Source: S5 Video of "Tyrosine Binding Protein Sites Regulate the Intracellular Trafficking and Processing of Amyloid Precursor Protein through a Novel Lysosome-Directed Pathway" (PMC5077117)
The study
The authors switch on photoactivatable GFP-tagged APP at the Golgi of living SN56 cells (mouse septal neuron x neuroblastoma hybrid, differentiated with dibutyryl cAMP) and follow where it goes, testing mutations in its cytoplasmic tail and drugs acting on protein kinase C.

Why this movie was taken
It shows the S711A mutant, whose serine 711 cannot be phosphorylated. Green: βAPP S711A-paGFP (the last 112 amino acids of APP), dim until lit at 405 nm. Red: LAMP1-mRFP, lysosomes. Blue: GalT-CFP, Golgi. White circles mark the initial photoactivation regions on the Golgi. Single confocal view at 37°C, optical section 1 µm, cropped around the Golgi. Photoactivation alternates with imaging for 15 min (on-screen label), then a chase without photoactivation; about 30 s between images, no clock printed. Scale bar 5 µm. The first and last frames look different; whether this is cell movement or another field is not stated.

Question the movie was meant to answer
Where does S711A APP photoactivated at the Golgi go over time, and does it overlap with the lysosome marker?

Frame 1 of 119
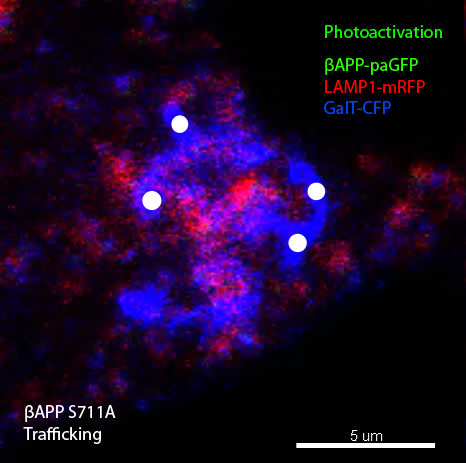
The Golgi of this SN56 cell forms a looping ribbon of GalT-bearing cisternae, with lysosomal membranes, marked by LAMP1, gathered among its loops and scattered through the surrounding cytoplasm. Newly made membrane proteins such as APP pass through the Golgi and are sorted at its trans face. From other work, APP can leave for the cell surface and be endocytosed later, or travel by an internal route to endosomes and lysosomes, where its processing can yield β-amyloid. Adaptors choose among these routes by reading short motifs in the cytoplasmic tail. Serine 711 appears to lie within one of them, YTSI, and is a known protein kinase C target; alanine there blocks phosphorylation, so the experiment asks whether APP still reaches lysosomes when this switch is fixed off.

The system is at its starting point: no clear paGFP signal stands out from the Golgi or lysosomes, so the APP pool is presumably present but still dark. Four activation sites sit on GalT-rich ribbon segments, so APP lit there should start as Golgi cargo. LAMP1 already mixes with GalT in the central Golgi, probably because lysosomes lie within the same 1 µm section or some LAMP1 is in transit. Overlap there will therefore be weaker evidence of lysosomal delivery than APP in LAMP1 bodies away from the ribbon.

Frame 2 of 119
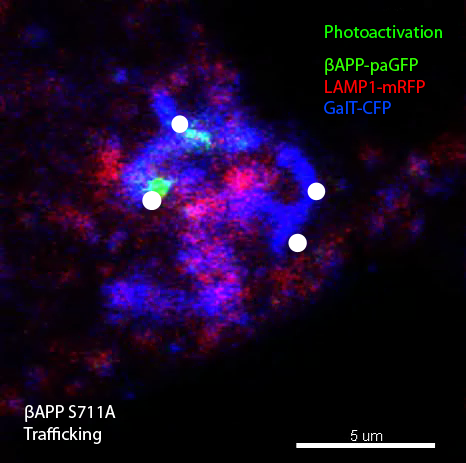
S711A APP has begun to light up as Golgi cargo: within about one imaging interval, paGFP appears beside the two activation sites on one side of the ribbon. One patch is compact and the other stretches along GalT-rich membrane. A fainter paGFP tint reaches along the arc between and beyond them, which suggests that some activated APP is already spreading sideways through connected cisternae. In other cells, Golgi membrane proteins diffuse this way over micrometres within tens of seconds. The compact patch holds little GalT at its core, so it may be a trans-Golgi subdomain, or simply the spot most strongly activated.

The other two sites remain dark. They may hold less APP, or the laser may have missed the ribbon, since Golgi and lysosomes have shifted together relative to the circles, as expected from cell or stage movement. The LAMP1-rich bodies show no clear paGFP, so there is no sign of lysosomal delivery yet.

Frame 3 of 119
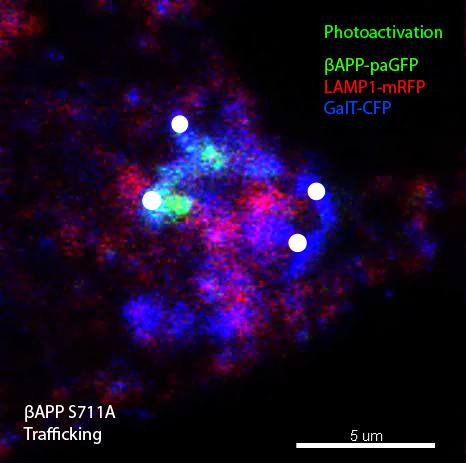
S711A APP is filling the left part of the Golgi ribbon. paGFP now lines much of the GalT-bearing arc between the two activated sites and surrounds the lower one, where it was faint or absent about 30 s earlier. Sideways diffusion through connected cisternae probably contributes, but another activation pulse could have lit fresh APP directly, because the ribbon has shifted under that circle.

The compact patch and the upper patch moved by roughly the same distance and direction as the whole Golgi, so neither has left as a carrier. The compact patch stays bright and poor in GalT while its neighbours fill, which favours a domain that holds APP, perhaps trans-Golgi. Its centre may carry a little LAMP1, but this is too weak and too close to the ribbon to count as delivery.

The opposite ribbon arm remains dark although both circles now touch it. It may hold little APP or be poorly connected to the filling arc. Separate LAMP1 bodies still show no clear paGFP.

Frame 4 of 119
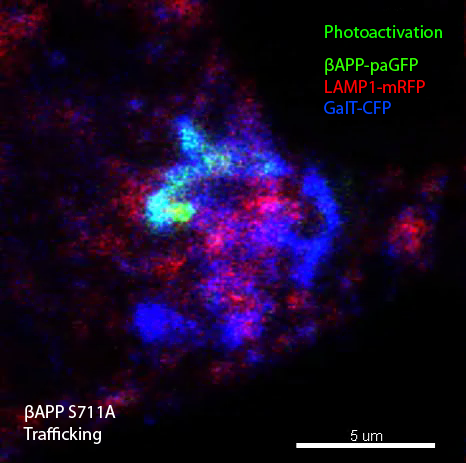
S711A APP is still accumulating in the Golgi and spreading along the ribbon. paGFP now strongly overlaps GalT at the lower left bend and lights the upper tip, the two places on the activated side that the circles partly covered before, so some of this gain may only have been hidden. The bright spot midway along the arc has softened into a more even band, and a weak paGFP tint reaches the arc's far shoulder. With no activation site marked at that shoulder, sideways diffusion through connected cisternae is the likeliest explanation.

The compact GalT-poor patch persists beside the bend, still moving with the Golgi, as expected of an attached domain. Its edge mixes slightly with LAMP1, but this is still too close to the ribbon to show delivery. The opposite arm gains little if any paGFP, which still fits poor connection or low APP there. A LAMP1-rich body outside the Golgi, now clearer, probably after moving within or into the section, carries no evident APP.

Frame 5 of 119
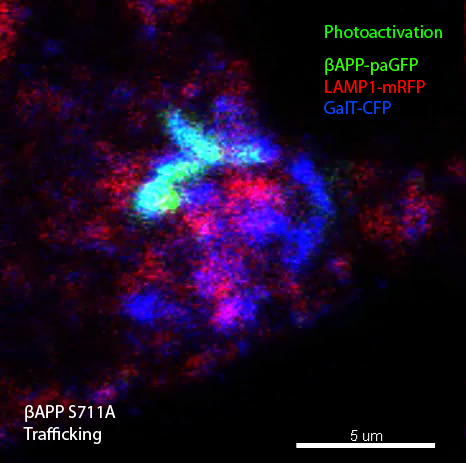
S711A APP now fills the activated side of the Golgi as a nearly continuous pool. paGFP rises sharply from the bend along the arc to the upper branch and also strengthens in the shoulder, beyond the marked sites. Repeated activation keeps adding lit APP, and diffusion through connected cisternae probably evens it out. The opposite arm, separated from the shoulder by a gap in this section, stays almost dark, further favouring poor connection.

APP and GalT do not match exactly: paGFP lies slightly toward the arc's inner edge, but by only about 0.1 µm, too little to establish separate Golgi zones when the cell also moves between channel scans. The compact patch, now more overlapped by the bend, is the stronger sign of segregation because its core is clearly poor in GalT; it may be a trans-Golgi domain. A thin streak where patch meets bend combines all three markers, but bright, crowded membranes make it weak evidence of delivery. The central LAMP1 cluster and separate LAMP1 bodies still lack clear APP.

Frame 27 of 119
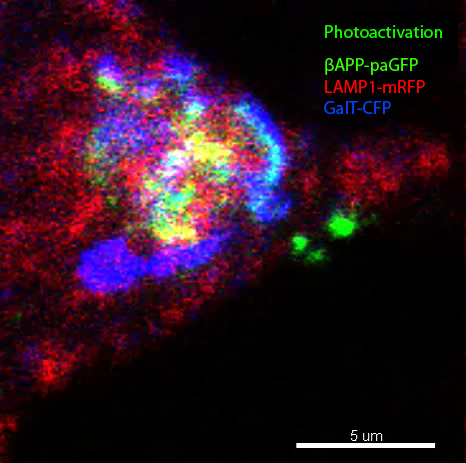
S711A APP is shifting from the activated Golgi arc into the LAMP1-rich centre, the first good evidence of lysosomal delivery here, so blocking phosphorylation at S711 does not appear to prevent it. Photoactivation is just ending, about 13 min on at 30 s per image. The shift began over frames 21-24, when paGFP fell by more than a quarter in the left arc and roughly doubled in the centre while GalT barely changed, which argues against a mere change of slice. paGFP now follows LAMP1 more closely than GalT. LAMP1 brightened about 1.8-fold everywhere at frame 25, probably a detector or display change, so the overlap looks more sudden than it was. An activation site moved over the centre, or crowding in a 1 µm section, could still contribute. LAMP1 bodies farther out lack clear APP.

The opposite arm filled around frames 9-13, so its earlier darkness did not mean lasting isolation; either exchange or direct activation could have filled it. The lower GalT-rich mass stays almost empty.

Bright paGFP bodies without clear GalT or LAMP1, up to about 1 µm across, have gathered since frame 18 at the cell margin, and a smaller one sits at the opposite arm's upper tip. They are probably endosomes or post-Golgi carriers, showing that not all APP is lysosomal.

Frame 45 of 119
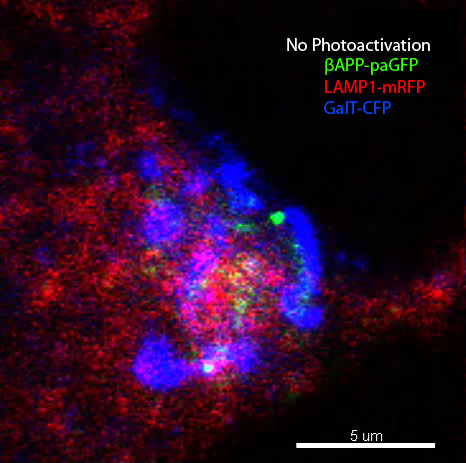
With photoactivation over, lit S711A APP is now draining from both Golgi and lysosomal membranes faster than it is replaced. About 22 min in, roughly 9 min into the chase, paGFP has largely left the GalT-bearing membranes while GalT itself stays, as expected of passing cargo beside a resident enzyme. A thin paGFP line remains along the opposite arm. It lies inside the GalT here but outside it one image earlier, by up to about 0.5 µm, so movement between channel scans sets its side and it does not mark a Golgi face.

The LAMP1-rich centre has lost about two-thirds of its paGFP, with half gone about 5 min into the chase, while most LAMP1 signal stays. APP is therefore passing through or being consumed, not building up. In earlier work on these cells, γ-cleavage in lysosomes was proposed to release APP's paGFP-bearing tail into the cytosol, and loss outpaced bleaching (PMC4237969). That fits, but onward exit, bleaching or movement out of the section could add to the loss here.

A compact paGFP body persists beside the upper end of the arm, without clear GalT or LAMP1, probably an endosome or carrier. Another sits at the neck of the lower GalT mass, where scan offsets make overlap unreliable. The large margin bodies shrank within about 5 min of the chase to small, intermittent spots, and outlying LAMP1 bodies still lack clear APP.

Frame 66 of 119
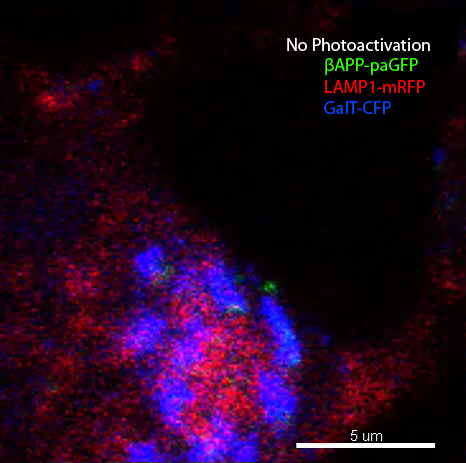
Lit S711A APP has now almost completely cleared from this region. About 33 min in, roughly 20 min into the chase, GalT still outlines the Golgi, whose right arm now appears as two segments, but only a trace of paGFP tints the cisternae. APP is therefore behaving as transient cargo.

The central LAMP1 cluster persists, yet its paGFP has fallen to about an eighth of its level at the end of activation, and outlying LAMP1 bodies have gained none. A stable lysosomal store is therefore unlikely. APP was probably cleaved or degraded after delivery, or left for other membranes; bleaching may exaggerate the loss, and the movie cannot separate these routes. The bodies at the neck of the lower GalT mass stayed visible until about frame 58, after which that part of the Golgi slid to the edge of the cropped field.

A compact paGFP body still sits at the gap above the right arm. It has come and gone at this same place since activation while the Golgi shifted, so it is better explained by one lingering APP site moving in and out of the section than by new carriers passing.

LAMP1-bearing cytoplasm now borders the dark area beside this gap on several sides, so that area is probably the nucleus. It lies across the Golgi from the margin where the large APP bodies gathered earlier; that margin is probably the cell edge.

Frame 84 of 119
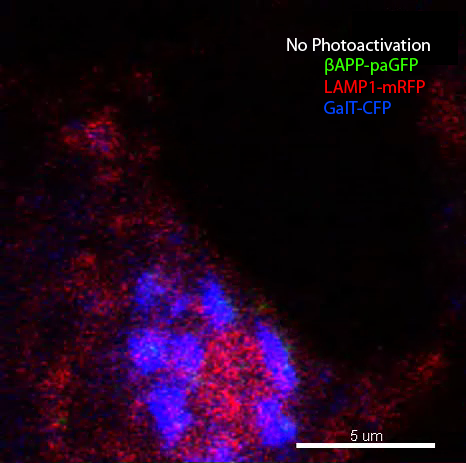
Lit S711A APP has stayed cleared: about 42 min in, roughly 28 min into the chase, the wave of cargo has passed and paGFP is down to faint, flickering traces. GalT still marks bright Golgi segments around the central LAMP1 cluster, yet neither compartment regains APP. In other cells some APP returns from endosomes to the trans-Golgi, and mimicking phosphorylation at the equivalent serine promotes this return (PMC2994555), so S711A may return little; any return here is too small to see. Late build-up in lysosomes is also not evident, which fits cleavage or degradation after delivery, or dispersal elsewhere.

A weak paGFP trace persists by the gap near the right arm's upper end. The compact body there was bright again around frames 72-73, so this is probably the same lingering APP site, now mostly outside the section.

The left GalT masses now look rounder and less mixed with LAMP1. This came on within about a minute as the Golgi shifted, so it probably reflects a different slice through the same organelles. It supports treating some earlier GalT–LAMP1 overlap as crowding within the section.

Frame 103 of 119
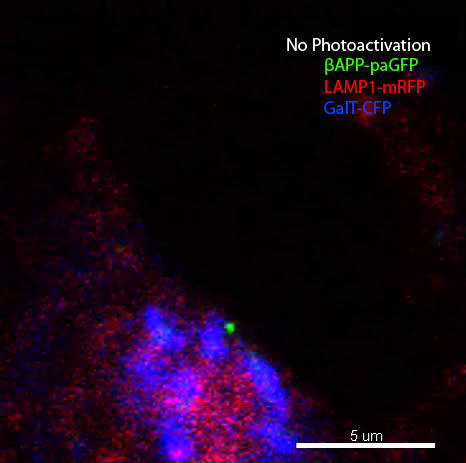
A small amount of lit S711A APP survives outside the lysosomes, while the bulk stays cleared about 51 min in, roughly 38 min into the chase. A compact paGFP body, about 0.4 µm across and without clear GalT or LAMP1, sits at the nuclear edge by the gap above the right Golgi arm. With no deliberate photoactivation, it most likely carries APP lit earlier, probably in an endosome or post-Golgi carrier. It appeared within one imaging interval as the Golgi shifted in the section, so it more likely came into view than formed there. A body was also bright here at frames 92-93 and vanished in between, at the place where earlier ones appeared, which favours one lingering site over a series of passing carriers.

The right arm keeps a faint paGFP tint, while the LAMP1 cluster gains none, so late lysosomal storage remains unsupported. GalT and LAMP1 mix again in the left Golgi, and the right arm looks more continuous, supporting slice changes rather than lasting Golgi remodelling.

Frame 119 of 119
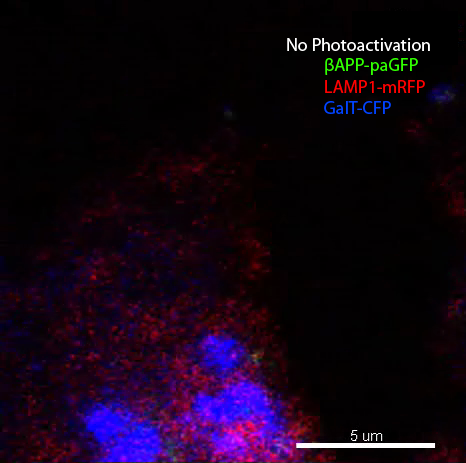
Lit S711A APP ends the movie almost completely cleared, about 59 min in and 46 min into the chase. GalT still marks bright Golgi bodies, although part of the Golgi now lies outside the cropped field, so Golgi in view has lost its cargo signal. The bright paGFP body at the nuclear edge is no longer seen; it may have left the slice, moved on or lost its APP. A faint speck near the upper Golgi body mixes paGFP with LAMP1, but it is no stronger than the fleeting traces at Golgi edges in the minutes before, so it is not evidence of late delivery.

Golgi and nuclear edge move together by a micrometre or more between some images, which suggests cell movement or focus drift. The rounder, separate Golgi bodies therefore probably reflect a new slice rather than fragmentation.

Overall, S711A APP left the Golgi and overlapped LAMP1 mainly from about 11 to 18 min, strongest around the end of photoactivation, without lasting build-up. That fits lysosomal delivery followed by cleavage or degradation, although exit elsewhere, bleaching and slice changes remain possible.

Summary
Golgi-resident GalT stays in the cisternae while S711A APP passes through as cargo, which can then be sorted to lysosomes, endosomes or the cell surface. paGFP appeared beside two activation sites within about 30 s and by 2 min filled that side of the ribbon, probably by fresh activation plus diffusion; the opposite arm filled only around frames 9-13. From about frame 18 bright bodies lacking GalT and LAMP1 gathered at the cell margin. From about frame 22, still during photoactivation, APP moved from the left arc into the LAMP1-rich centre while GalT stayed. This overlap was strongest around the end of activation (frames 27-31), fell by half about 5 min into the chase, was down to about a third by 22 min and nearly gone by 33 min. Traces stayed low to 59 min, apart from a compact body at the nuclear edge that came in and out of view. The kymograph's later darkness is not clearance, because the Golgi moved off its fixed line.

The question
Largely answered for this cell. S711A APP starts in the Golgi (frames 2-5), then overlaps LAMP1 in the central cluster (from frames 22-24, fading by frame 45 and nearly gone by 66). Lysosomal delivery therefore appears possible without S711 phosphorylation, as in fixed cells, where the equivalent mutant overlapped a lysosomal enzyme more than wild type (PMC2994555). LAMP1 brightened about 1.8-fold across the field at frame 25, exaggerating the overlap, but the transfer had already begun. Crowding in a 1 µm section and possible direct activation over the centre leave some doubt. Outlying LAMP1 bodies never clearly fill; the same is true of most of them in the companion wild-type movie, where a LAMP1 patch inside the Golgi ring gains APP. The final fate is unresolved: cleavage freeing the paGFP tail is likely from earlier work (PMC4237969), but degradation, exit, bleaching or movement could each remove signal. In the companion Y709A movie, paGFP took roughly three or more times as long to halve, which makes bleaching alone less likely, though imaging conditions may differ. One cell of each kind cannot show whether delivery efficiency changed.

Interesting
First, a compact GalT-poor patch holds APP beside the ribbon (frames 2-5), possibly a trans-Golgi exit zone. I am moderately sure of the patch, less of its identity. The apparent inner-edge enrichment is weak: early offsets are about 0.1 µm, and in the chase the offset changes side between images. Imaging APP with TGN46 or golgin-97 at super-resolution, with all channels scanned together, would test it.

Second, bright APP bodies lack clear GalT and LAMP1, at the cell margin (frames 18-36, then small spots) and at one site by the right arm (on and off to frame 104). They may be endosomes or carriers on a non-lysosomal route. Their presence is clear, their identity uncertain. Rab5, Rab7 or Rab11 markers, fast volume imaging and blocked endocytosis could separate direct transport from surface recycling.

Third, APP filled Golgi regions unevenly: the opposite arm lagged by several minutes, and the lower GalT mass was almost empty at frame 27. This could mean poor connection or little APP cargo; the difference is clear but its cause is not. Photobleaching GalT in one region would test connection, and activating the whole Golgi would show how much APP each region holds.

